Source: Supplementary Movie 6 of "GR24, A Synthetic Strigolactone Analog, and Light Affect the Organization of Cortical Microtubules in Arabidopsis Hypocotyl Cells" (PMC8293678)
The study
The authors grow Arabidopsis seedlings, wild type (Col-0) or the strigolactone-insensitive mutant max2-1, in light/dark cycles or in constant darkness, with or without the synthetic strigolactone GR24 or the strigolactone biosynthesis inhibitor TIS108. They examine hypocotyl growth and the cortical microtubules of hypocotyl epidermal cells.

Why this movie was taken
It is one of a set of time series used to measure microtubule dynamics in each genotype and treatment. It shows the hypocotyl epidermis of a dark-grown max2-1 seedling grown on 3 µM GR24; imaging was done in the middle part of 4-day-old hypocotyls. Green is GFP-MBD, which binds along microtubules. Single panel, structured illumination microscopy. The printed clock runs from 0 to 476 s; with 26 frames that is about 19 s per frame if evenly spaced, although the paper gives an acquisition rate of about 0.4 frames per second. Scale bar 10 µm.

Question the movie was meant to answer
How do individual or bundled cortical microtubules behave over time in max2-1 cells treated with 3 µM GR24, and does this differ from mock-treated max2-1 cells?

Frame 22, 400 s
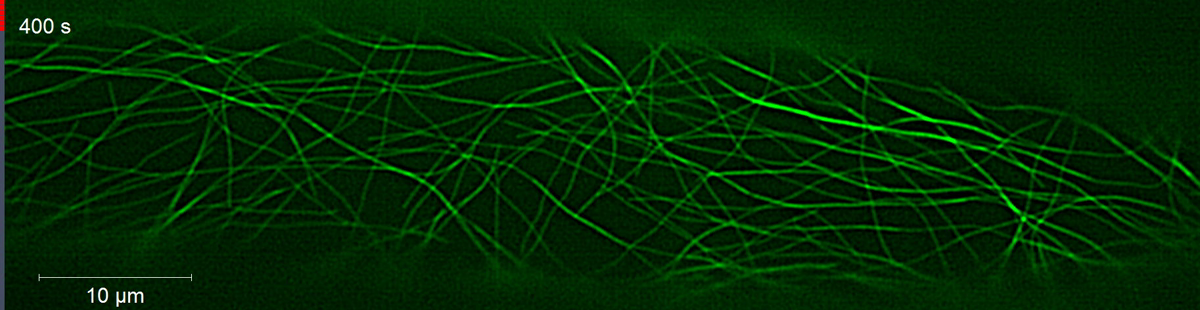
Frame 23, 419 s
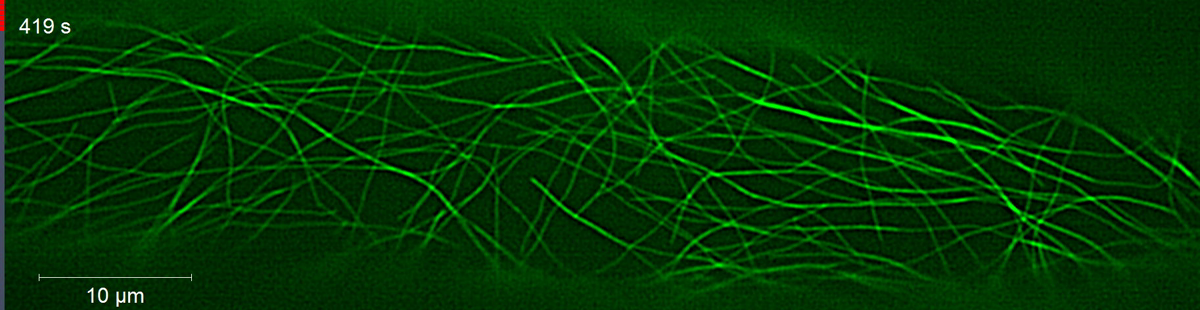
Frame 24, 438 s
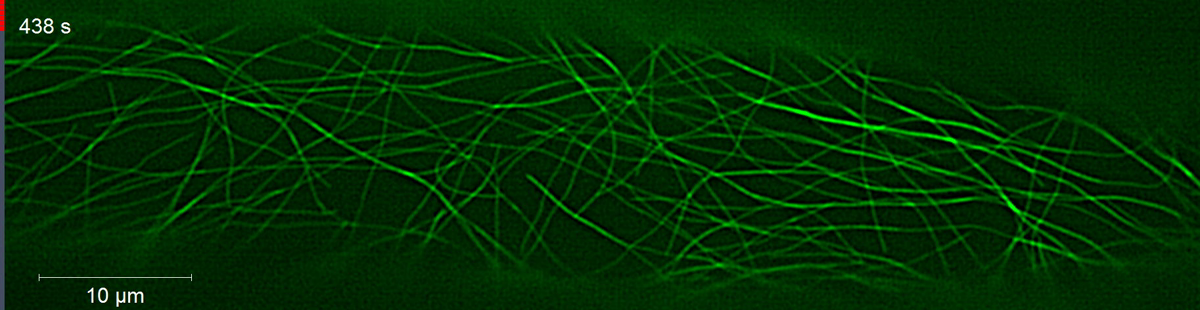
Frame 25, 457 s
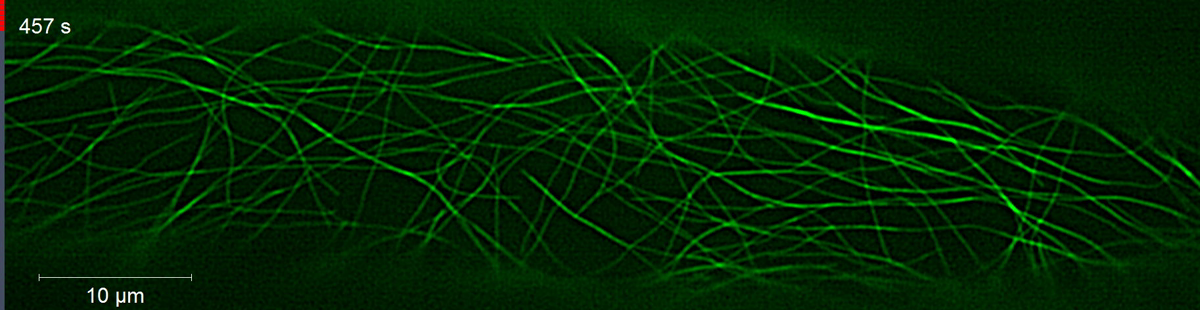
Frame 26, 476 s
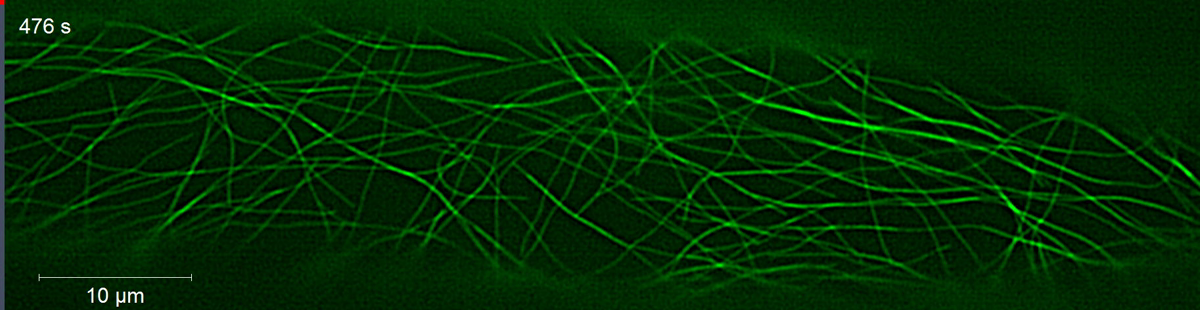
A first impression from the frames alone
A curved polymer about 5 µm long appears in one interval and closes a ring-like outline about 3 µm wide, as a nearby growing end vanishes. Seen: no arc is present at 419 s, a smooth arc is there at 438 s, and the ring-like outline remains at 457 and 476 s. Growing ends elsewhere in this cell advance at about 2-5 µm/min, while plain growth of the arc would need more than 15 µm/min. Inference: a weakly anchored growing end lifted off the cortex, bent and settled again along a new path. This would create a new orientation without nucleation or severing. That the bent form lasts at least 38 s suggests it became re-anchored or crosslinked. Whether the ring is one polymer or several crossing arcs cannot be told.

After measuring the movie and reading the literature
A growing microtubule swings round and settles again
In one plant cell the free front part of a growing microtubule most likely came loose, swung round through more than a right angle within 19 seconds, settled in a tight curve and kept growing in its new direction.

One clear event was found in one of six movies; the motion itself falls between two frames, and no z-sections, faster frames or tip marker exist to show it. What is seen is the before and the after.

A new microtubule emerges around frames 16-17 from a small hub, grows down and left, makes no progress for one interval at a thick bundle (frames 19-20), crosses it, and advances until frame 23. In frame 23 its front has already slid sideways by about half a micrometre. In frame 24 that front is gone and a smooth arc runs from the same base round to the right; the arc signal rises from at most 0.09 to 0.45-0.53 and stays. The picture is registered to within 0.2 px.

The one decisive test that could be run was length. If the arc is the lost polymer, it should be as long as that polymer plus one interval of growth. Traced lengths in frames 21-26 are 3.9, 4.8, 5.8, 6.7, 7.7 and 8.3 µm. The step across the swing, 0.90 µm, lies with the two before (0.89, 1.04) and the first after (1.01); the last is shorter, 0.64. The tracing was done once, by eye-placed points, and is faint in parts. A new microtubule growing along the arc would need over 15 µm/min against 2.25 ± 1.35 published. A hidden one coming into focus is less easily excluded. I put the single-polymer swing at 0.88. Re-attachment is inferred from a curve of about 1 µm radius lasting 38 s and continued straight growth; the force is untested.

The 'ring' is only an outline: its right side and top are older microtubules.

A detector that recovers this event found no equal in five other movies. In movie 8 (max2-1, TIS108) a diagonal segment (0.22-0.34) falls to 0.02 in frame 12 as a horizontal one appears from about the same point; its donor had not been growing, so it is only a candidate. Movie 8 frame 5 and movie 5 frame 5 show segments of several micrometres appearing at once without a clear donor, which speaks partly for the focus rival. No effect of GR24 or max2-1 can be tested with one cell per condition.

The paper's Figure 8 boxes miss this place, and no mention was found in the text searched. The behaviour is already in print: PMC4715342 describes partial detachment and swinging of a growing end at crossovers, with re-attachment, in wild-type Arabidopsis. PMC5997327 shows swinging endoplasmic microtubules in clasp-1. This is one more, well-followed example. A straight-line kymograph would probably score it as a sudden loss (inference).

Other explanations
1. An unrelated microtubule just under the plane came into focus while the old one shrank: about 0.07. For: single plane, and sudden appearances in movies 5 and 8. Against: no signal on the arc beforehand, same base, matching length.
2. The old polymer shrank and a new one grew along the arc: about 0.03. Needs about 5 µm in 19 s (over 15 µm/min) against 2.25 ± 1.35 µm/min published for this treatment. The shrinkage alone is possible (9.03 ± 7.38 µm/min).
3. Severing and transport of a fragment: under 0.02. The arc is traced continuously to the base, though the trace is faint in parts.
4. Drift, focus change or display artefact: under 0.01.

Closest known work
PMC4715342 (opened by keyword) is nearest: its Fig. 4a reports a wild-type Arabidopsis cortical microtubule with 'partial detachment and swinging of the growing end as it grows across other MTs', which then re-attaches, and it ties weak attachment to clasp-1. Same: the event, its place at a crossover, the re-attachment. Different: here max2-1 with GR24, dark-grown hypocotyl, a larger-looking turn and a lasting tight curve (its figure was not viewed, so sizes were not compared).
PMC5997327 (opened by keyword): endoplasmic microtubules in clasp-1 root cells bend and swing away without depolymerising. Same: swinging of a whole end. Different: endoplasmic, mutant, root.
Lead from memory only, not found by search: Sainsbury and others 2008, on streaming and partial membrane detachment in cortical microtubule reorientation.
Left as new: only one more example, with a length record through the swing.

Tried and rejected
A strict detector of suddenly new segments missed the known event (0 hits in main) and was discarded. A relaxed one found it (31 skeleton px, frame 24) and was run on six movies. Rejected hits: left image edge, brightness/focus change in movie 5 frame 18, focus change in movie 7 frame 7, noise in movie 2, ordinary wobble or end growth in movies 1 and 7. Static hooks in movie 1 show curved microtubules in mock Col-0, origin not seen. The movie 8 exchange is not counted as a full repeat: its diagonal donor showed no growth in frames 8-11 and ended at a bundle that could hide its tip. Movies 3 and 4 were not opened (limit of five).

